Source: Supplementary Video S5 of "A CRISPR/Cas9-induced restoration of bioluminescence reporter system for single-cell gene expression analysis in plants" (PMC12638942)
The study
The authors put an inactive firefly luciferase gene, LUC40Ins26bp, into the Arabidopsis genome under the constitutive CaMV35S promoter. A 26-bp insertion at codon 40 causes a stop codon and frameshift and carries a CRISPR target site. Gold particles deliver Cas9 and guide RNA plasmids into scattered leaf cells. The design is that small repair errors at the cut could put the gene back in frame.

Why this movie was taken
It is single-cell monitoring in a second transgenic line, #38-2, besides the main line #28-3. Detached leaves were bombarded with the CRISPR/Cas9 constructs and kept on medium with luciferin. A bright-field image of the leaves comes first, then a single panel of greyscale bioluminescence images (150 s exposure, display range 1920-7000). Brightness reports light from active luciferase; there is no fluorescent marker. The printed number is time in hours, with 0 the start of constant light. Scale bar 5 mm.

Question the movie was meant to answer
Is there light from individual places in these leaves, where, and how does its intensity behave over time?

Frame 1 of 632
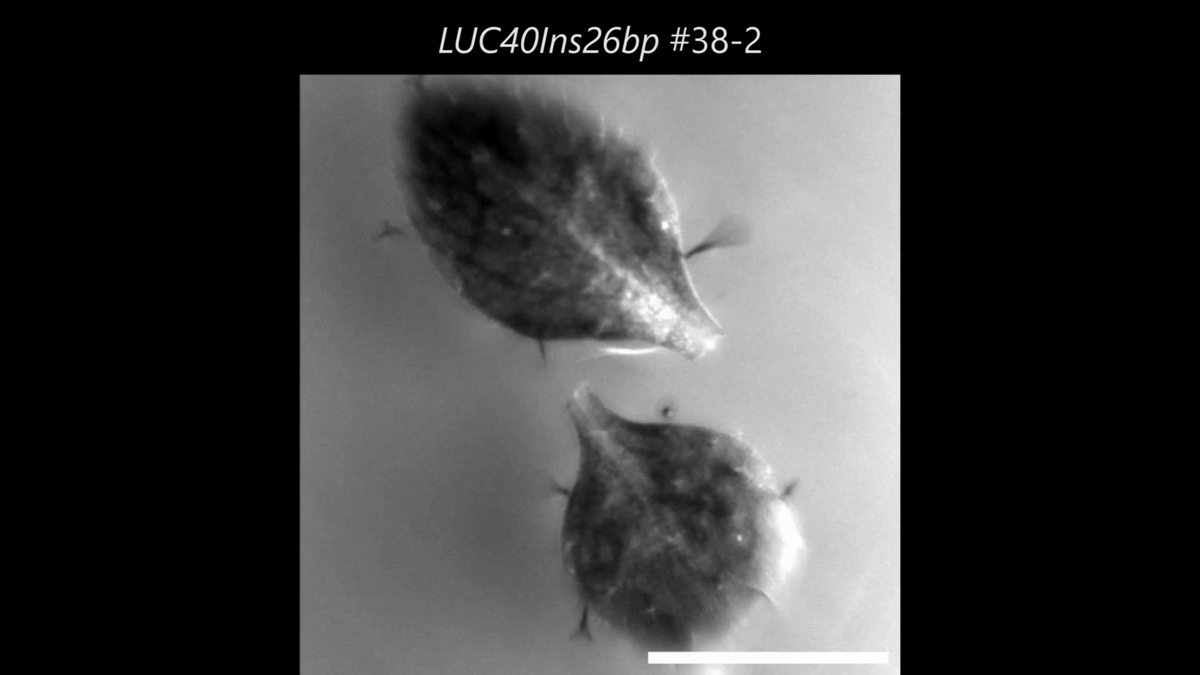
Two detached Arabidopsis leaves lie on luciferin medium, each with a blade tapering into a short cut petiole, a paler midrib zone and fine hairs, probably trichomes, along parts of the margin. In the blade, epidermis covers photosynthetic mesophyll, and veins supply both. A severed leaf has lost its root supply and shoot signals, but its cells can stay alive for days on moist medium in light.

Every cell of line #38-2 should carry LUC40Ins26bp and transcribe it from the 35S promoter, yet the frameshift and stop codon cut translation short, so no working luciferase is expected. Only a cell hit by a gold particle can express Cas9 and guide RNA. If end joining repairs the cut with an indel that restores the frame, that cell can make full-length enzyme, which oxidises luciferin using ATP and oxygen and emits light. Luciferase turns over, so brightness would follow recent synthesis, substrate and cell energy state as well as editing.

This frame is bright-field, so the pale petiole base and blade edge are reflected or transmitted light, not luciferase activity. Both blades look broadly intact, with no obvious collapse, but the image cannot show which cells were hit or edited.

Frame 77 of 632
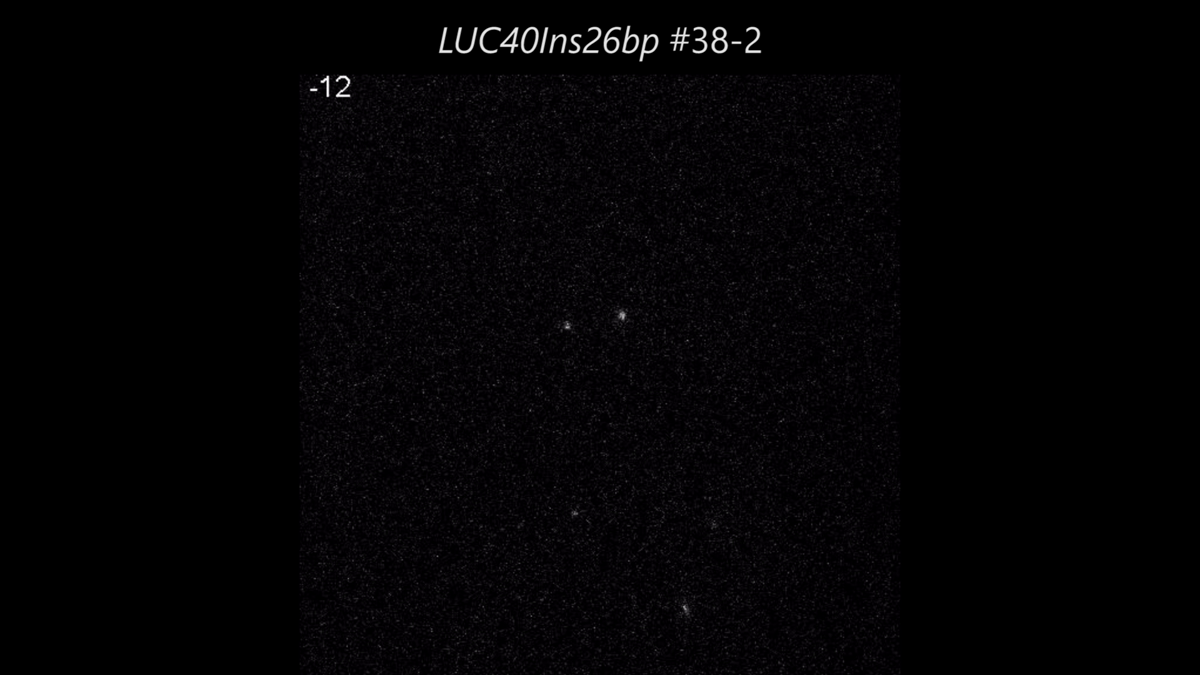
A few isolated places in both leaves are now making active luciferase, while the rest of the tissue stays dark at 12 h before constant light. Matched to the bright-field image, two spots lie in the basal half of the upper leaf, one beside the pale midrib zone and a weaker one near the margin. The lower leaf has a spot toward its tip, a fainter one near a side margin and a barely detectable one in the blade.

Such sparse, scattered light fits rare particle-hit cells in which repair of the Cas9 cut restored the reading frame. The dark surroundings suggest the 26-bp insertion still blocks luciferase elsewhere. Unequal brightness probably reflects differences in repaired copies, expression, luciferin supply or ATP. Each glow spans roughly 0.2 mm, but scattering spreads light, so size cannot count cells. One exposure cannot show when editing happened, and the faintest spot needs to persist to be trusted.

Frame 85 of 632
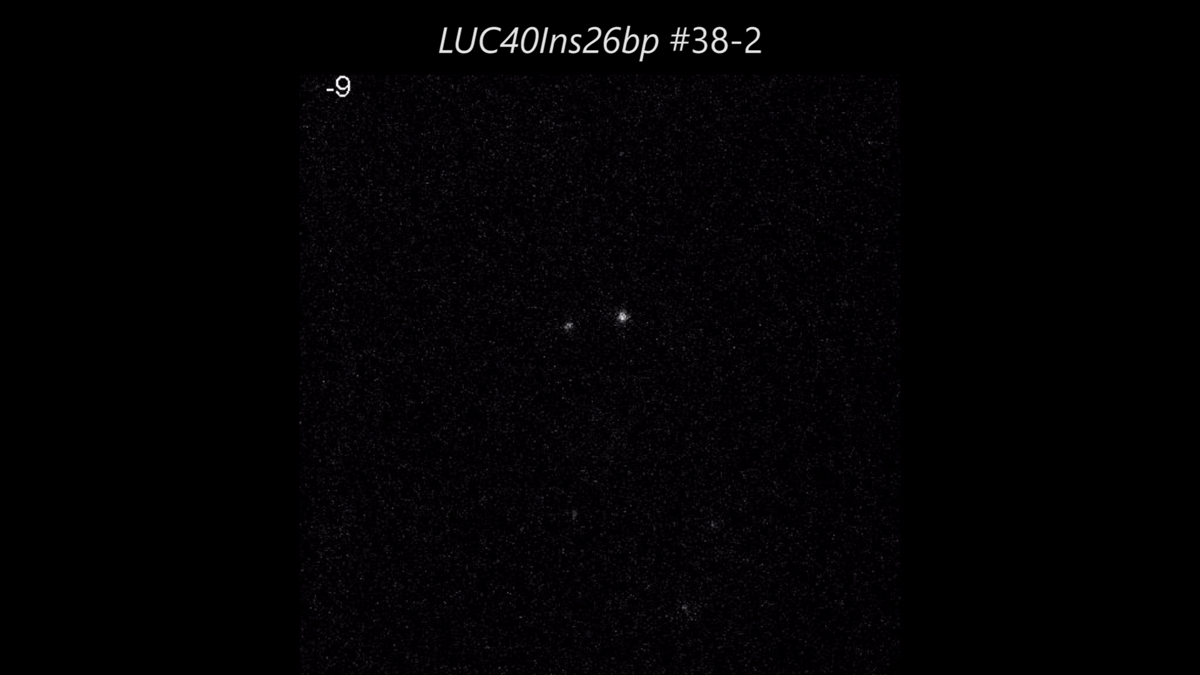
The luciferase-active places keep emitting over about three hours, but their outputs are beginning to diverge. All five spots stay at essentially the same leaf positions, including the faintest one in the lower leaf's blade. Its recurrence supports real local luciferase activity rather than chance noise. No new spot stands out, so there is no sign of another cell gaining detectable activity.

The cell, or few cells, beside the upper leaf's midrib brighten by about half, while the place near that leaf's margin changes little. The spot toward the lower leaf's tip loses nearly half its light in steps, and the one near its side margin loses about a third. A uniform change in detection cannot explain opposite trends, and the lower leaf's blade spot holds its faint output, so a cause shared by the whole leaf, or tilting, is not enough either. An edit is permanent, so dimming does not mean the repair was lost; probably luciferase synthesis and turnover, local luciferin, ATP or cell health differ.

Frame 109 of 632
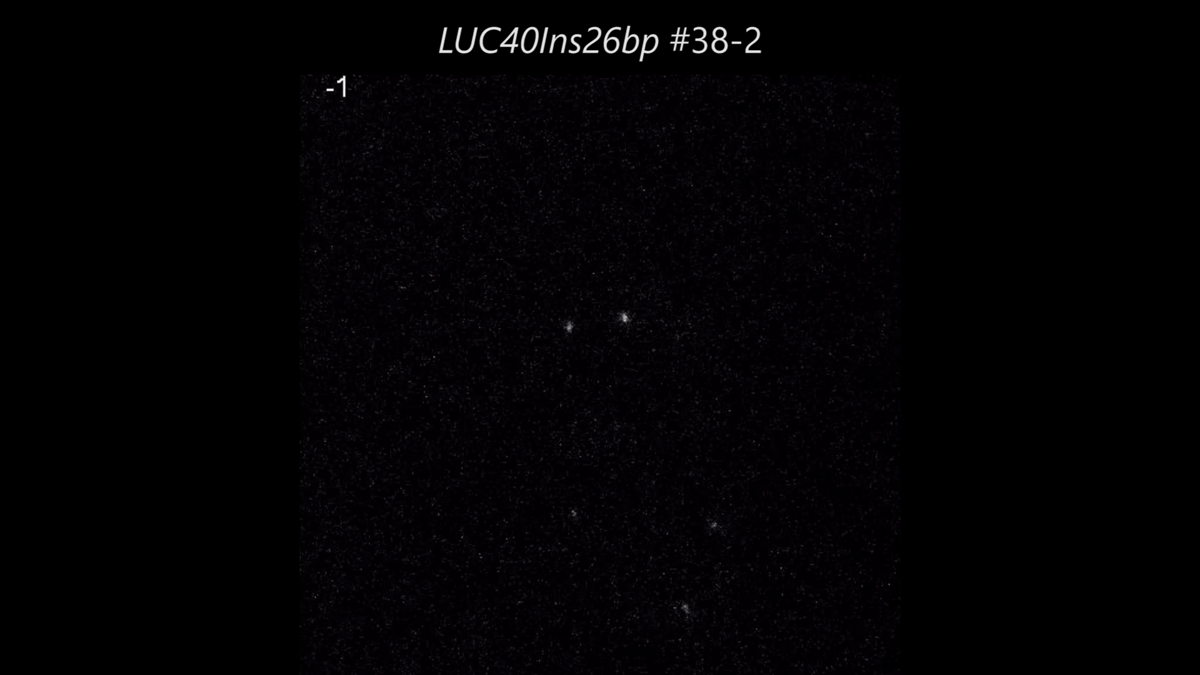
The luciferase-active places keep emitting through the last hours before constant light, but each output follows its own course. The cell or cells beside the upper leaf's midrib peak at about -8 h, lose about half their light by -5 h, and then fluctuate around that lower level to -1 h without a clear recovery. Their neighbour near the margin holds steady, so the two are now closer in brightness.

In the lower leaf, all three places strengthen by -3 to -1 h. The one toward the tip roughly doubles from its low at -5 h, and the other two gain about half. The earlier fading there was therefore not a lasting decline.

A halving within about three hours would need nearly stopped synthesis and rapid enzyme loss, or a fall in how well the enzyme works. The second is plausible: in duckweed, the daily swing of 35S-driven luciferase matches rhythmic luminescence efficiency, meaning substrates, ATP, oxygen or pH, better than a rhythm in enzyme amount (PMC12235419). The lower-leaf places rise together while the midrib place falls, so a condition shared within a leaf may contribute. A daily rhythm is possible, but less than one cycle cannot show it. No new place appears.

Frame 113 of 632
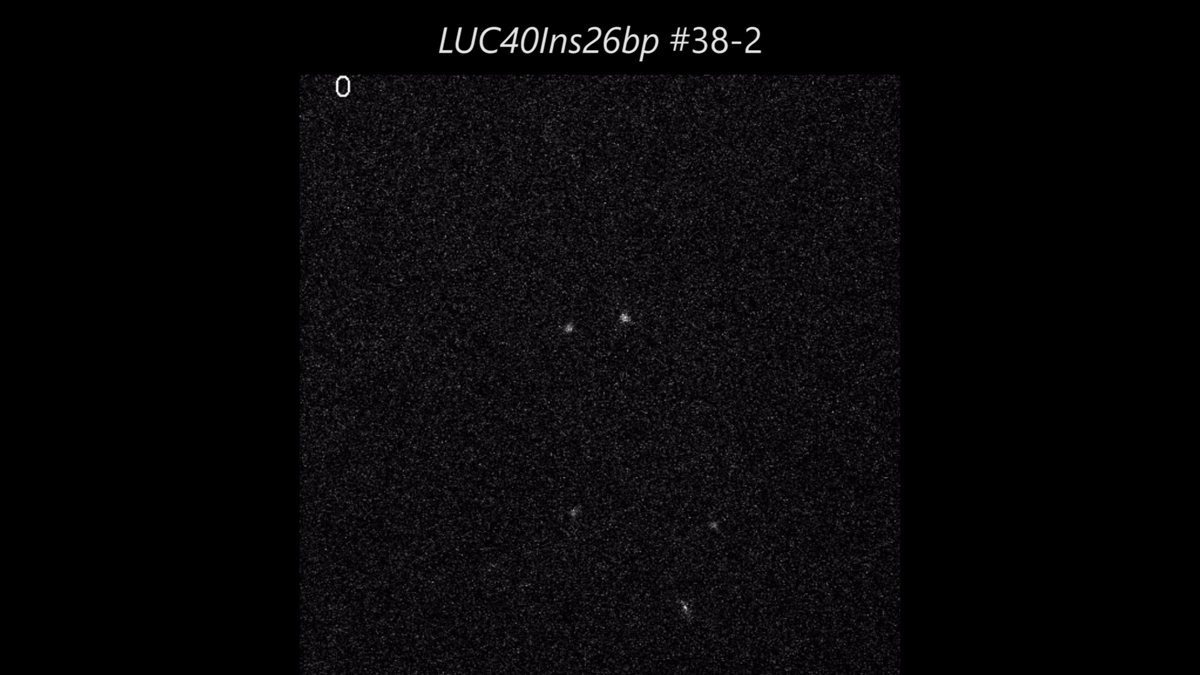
The five luciferase-active places carry on emitting as constant light begins, with no clear jump or collapse in any of them. The two in the upper leaf differ little from the hour before, so the midrib cells stay at the lower level they reached by -5 h. All three in the lower leaf can now be made out more clearly, but a raised background lifts faint light above the bottom of the display range, so this gain need not mean more enzyme activity.

The background rises almost equally over blades and bare medium, and the authors' movie of line #28-3 shows the same step at its own time 0, so it comes with the change in lighting or recording, not from luciferase switching on throughout the tissue. Chlorophyll afterglow would be expected to outline the blades, and the blades gain hardly more than the medium.

Light could alter ATP supply through photosynthesis or shift luciferase synthesis through the clock, but those effects would probably take longer to show. This frame is therefore best used as a baseline. No new active place is evident.

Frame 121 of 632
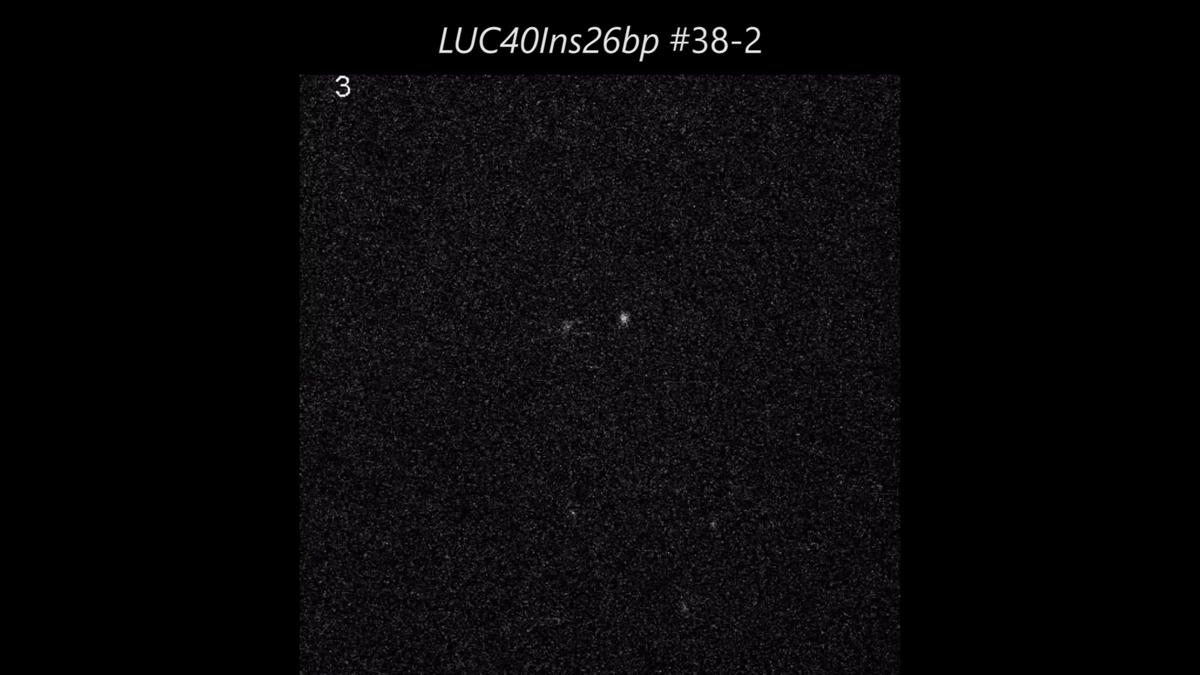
All five luciferase-active places keep emitting through the first three hours of constant light, and none shows a consistent rise or fall, so the change in lighting has not yet altered luciferase output in a shared way. Single exposures scatter. In the upper leaf, the midrib place is low at 1 h and strong at 3 h, while the one near the margin is somewhat low at 2 to 3 h. In the lower leaf, the place toward the tip is as strong at 2 h as at 0 h and weaker at 3 h. Averaged over these exposures, the upper-leaf places give about the light they gave in the hours before, and the lower-leaf places slightly more, which the raised background may partly explain.

The scatter is too fast and too uncoordinated to be read as luciferase being lost or made, because enzyme amount should change smoothly over hours. If light has raised ATP through photosynthesis, the effect is too small to see, or ATP was not limiting in these cells. No new place appears.

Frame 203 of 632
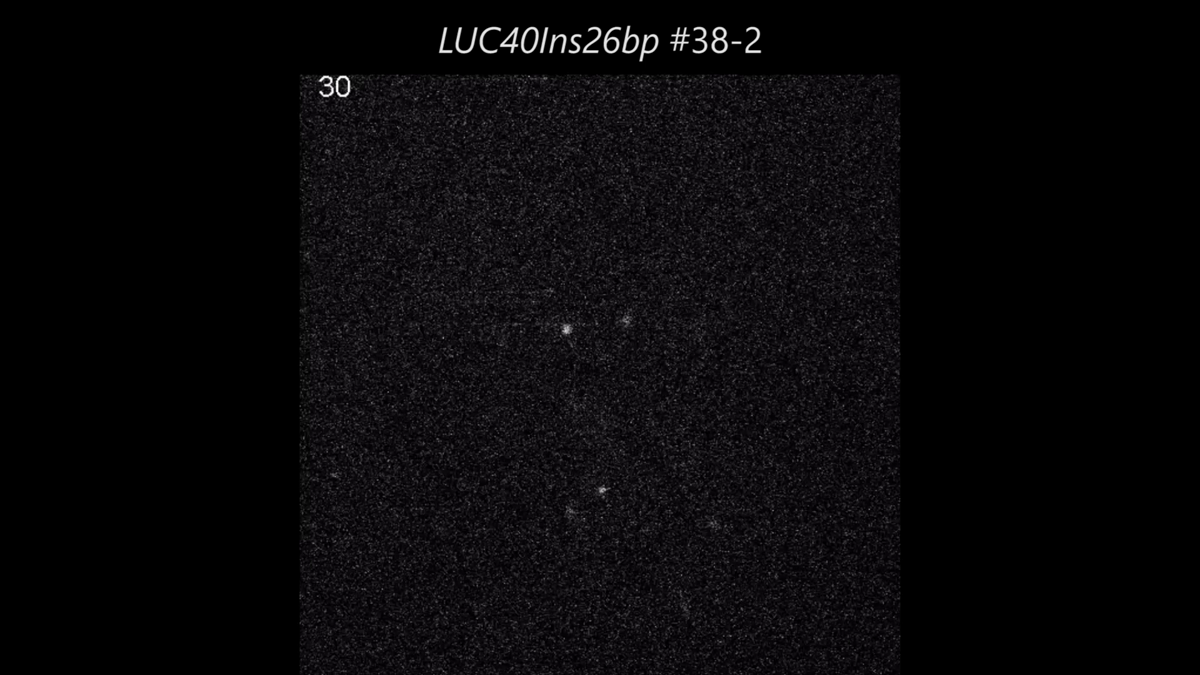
A sixth place has begun making detectable luciferase, in the lower leaf close to one of its earlier active places. It emerges at about 21 to 23 h and climbs through 30 h, when it far outshines the older neighbour still visible beside it, so this is not one spot moved by leaf growth or tilting. The cell may have repaired its target late, or repaired it earlier and only now accumulated enough enzyme to rise above the noise; light alone cannot date the cut.

The three older lower-leaf places fall together, losing about half their light between roughly 10 and 20 h, while the upper-leaf place near the margin stays level. That shared fall points to a condition of the lower leaf, such as luciferin, energy supply or clock phase. Two of them recover partly by 27 to 30 h; the third, in the blade, stays low but detectable.

The upper-leaf place near the margin holds steady to about 24 h, then nearly doubles by 30 h, while its midrib partner drifts down by about a third, reversing their order.

The lower leaf's petiole also gives a diffuse glow. The authors' controls with guide RNA alone or Cas9 alone show similar weak leaf and petiole light, so it probably does not report editing.

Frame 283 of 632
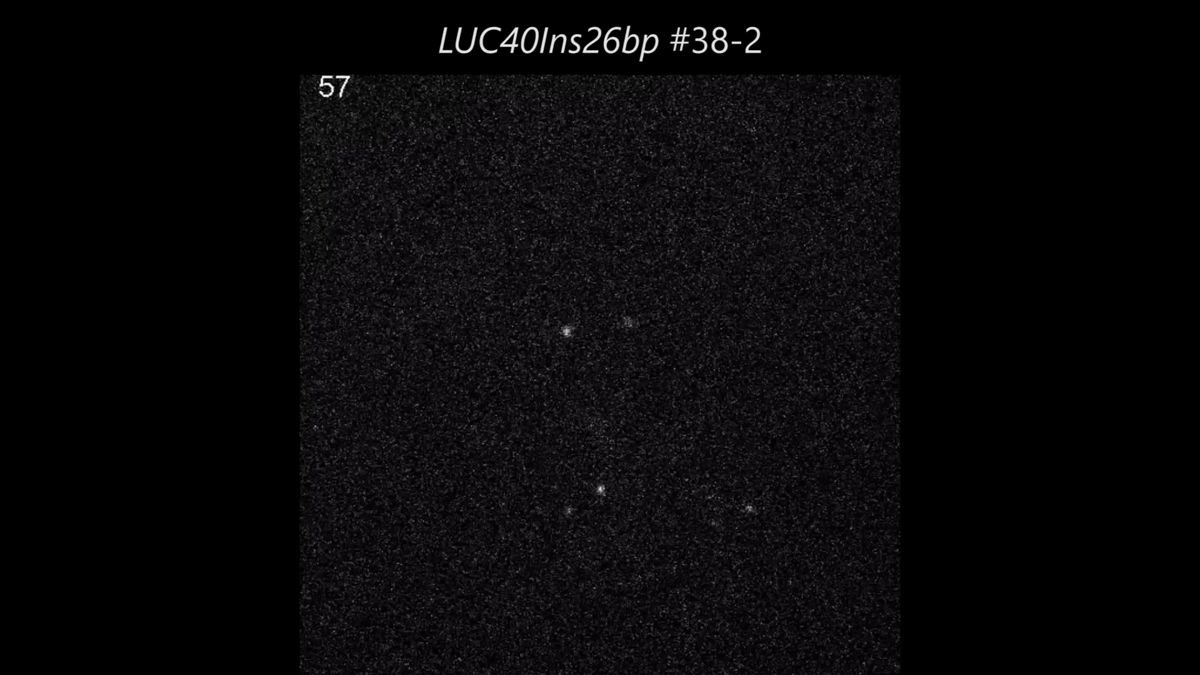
Two more places in the lower leaf begin making detectable luciferase. The seventh lies near the older blade place; it emerges at about 42 to 45 h and persists to 57 h beside that still faint neighbour, so tilting or growth does not explain it. An eighth, fainter and isolated, lies toward the tip on the same side as the older side-margin place; it builds slowly from about 37 to 40 h and persists. As with the sixth, late repair and slow enzyme build-up both fit. The sixth stays active, apart from a dip of about 40% near 39 h.

The brighter upper-leaf place loses about half its light by 42 to 47 h, then rebounds fully by 54 h. Its midrib partner peaks near 33 to 35 h, falls to about a third of that by 48 to 50 h and partly returns. The lower-leaf place toward the tip declines after about 41 h and stays weak, while the one in the blade remains faint but present.

Because the sixth shines and the seventh rises through the 42 to 48 h low, a general loss of detection is unlikely. The rebounds show surviving cells and suggest swings of roughly a day in luciferase amount or in how efficiently it emits, but more cycles are needed.

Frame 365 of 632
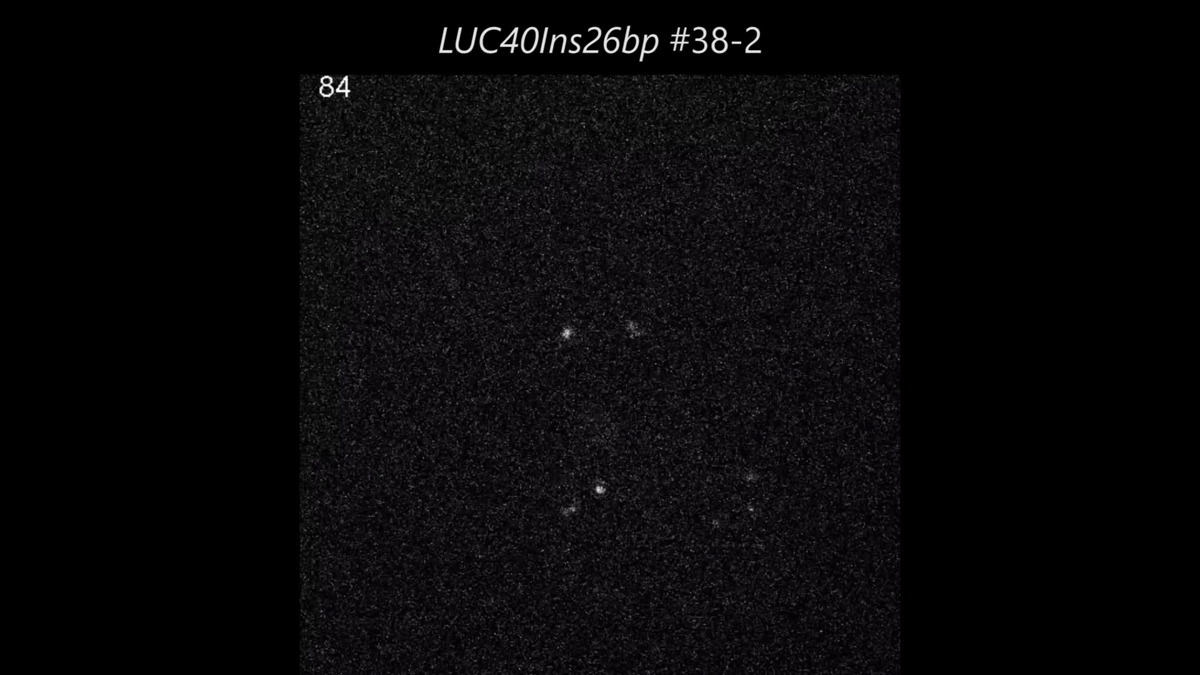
The brighter upper-leaf place repeats its swing in luciferase output, falling to about half at 63 to 68 h, doubling again by 78 to 83 h and still strong at 84 h. Its lows near 45 and 66 h, and its bright phases near 31, 54 and 81 h, recur about a day apart in constant light. This strengthens the case for a circadian influence on luciferase amount or emission efficiency. The sixth place brightens steadily to about 82 h with no such trough, and the seventh peaks near 79 h, then loses about a third. The older blade place, weak since about 16 h, more than doubles between 65 and 82 h, while the one toward the tip sinks to about a quarter of its early light.

The older place beside the sixth keeps emitting, and from about 72 to 77 h it is joined by a second source right next to it, equally bright by 80 h. A neighbouring cell has probably become detectable, through late repair or slow enzyme build-up; division is unlikely in mature blade tissue, and light alone cannot exclude it. Another source appears near the seventh at about 80 h and climbs through 84 h. The weaker upper-leaf place has gained a faint extension on its petiole side since about 66 h, perhaps another cell. The isolated eighth place holds steady.

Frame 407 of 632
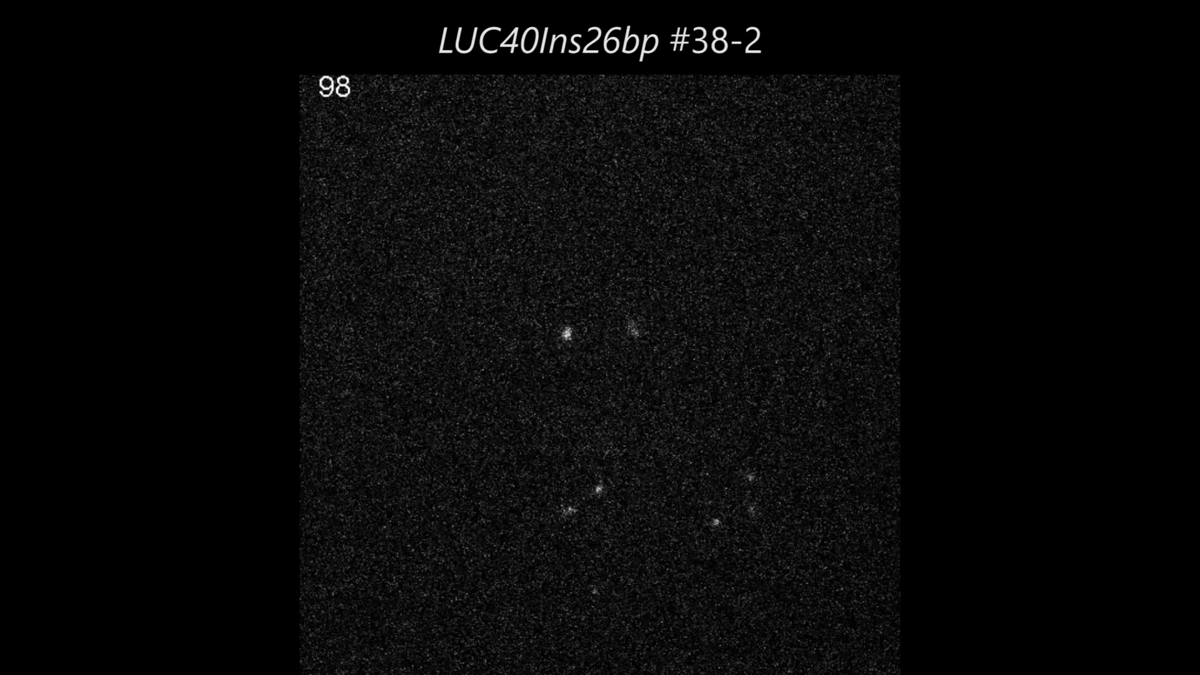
Places in the lower leaf that were recently dark are now lasting sources of luciferase light. The source that appeared beside the seventh at about 80 h strengthens to about 95 h, and the older blade place of that group rises by more than half to become the group's brightest by 98 h. The seventh weakens. Beside the sixth, the older side-margin place and its new neighbour together gain more than half, while the sixth itself stays bright to about 91 h and then loses about a quarter. Neighbours moving in opposite directions argue for local causes, such as luciferase synthesis and loss, luciferin or energy supply, over any shared change in detection. The isolated eighth place keeps a steady faint output.

The weaker upper-leaf place is lowest near 88 h and brightens to about 95 h, so its cells are still alive, and its extension persists. The brighter one dips only about 15% near 88 h, then reaches its highest output so far by about 96 to 98 h. That shallow low comes about 22 h after the one at 66 h, which keeps a daily rhythm plausible. Its small depth suggests damping, or that rising enzyme amount partly hides it.

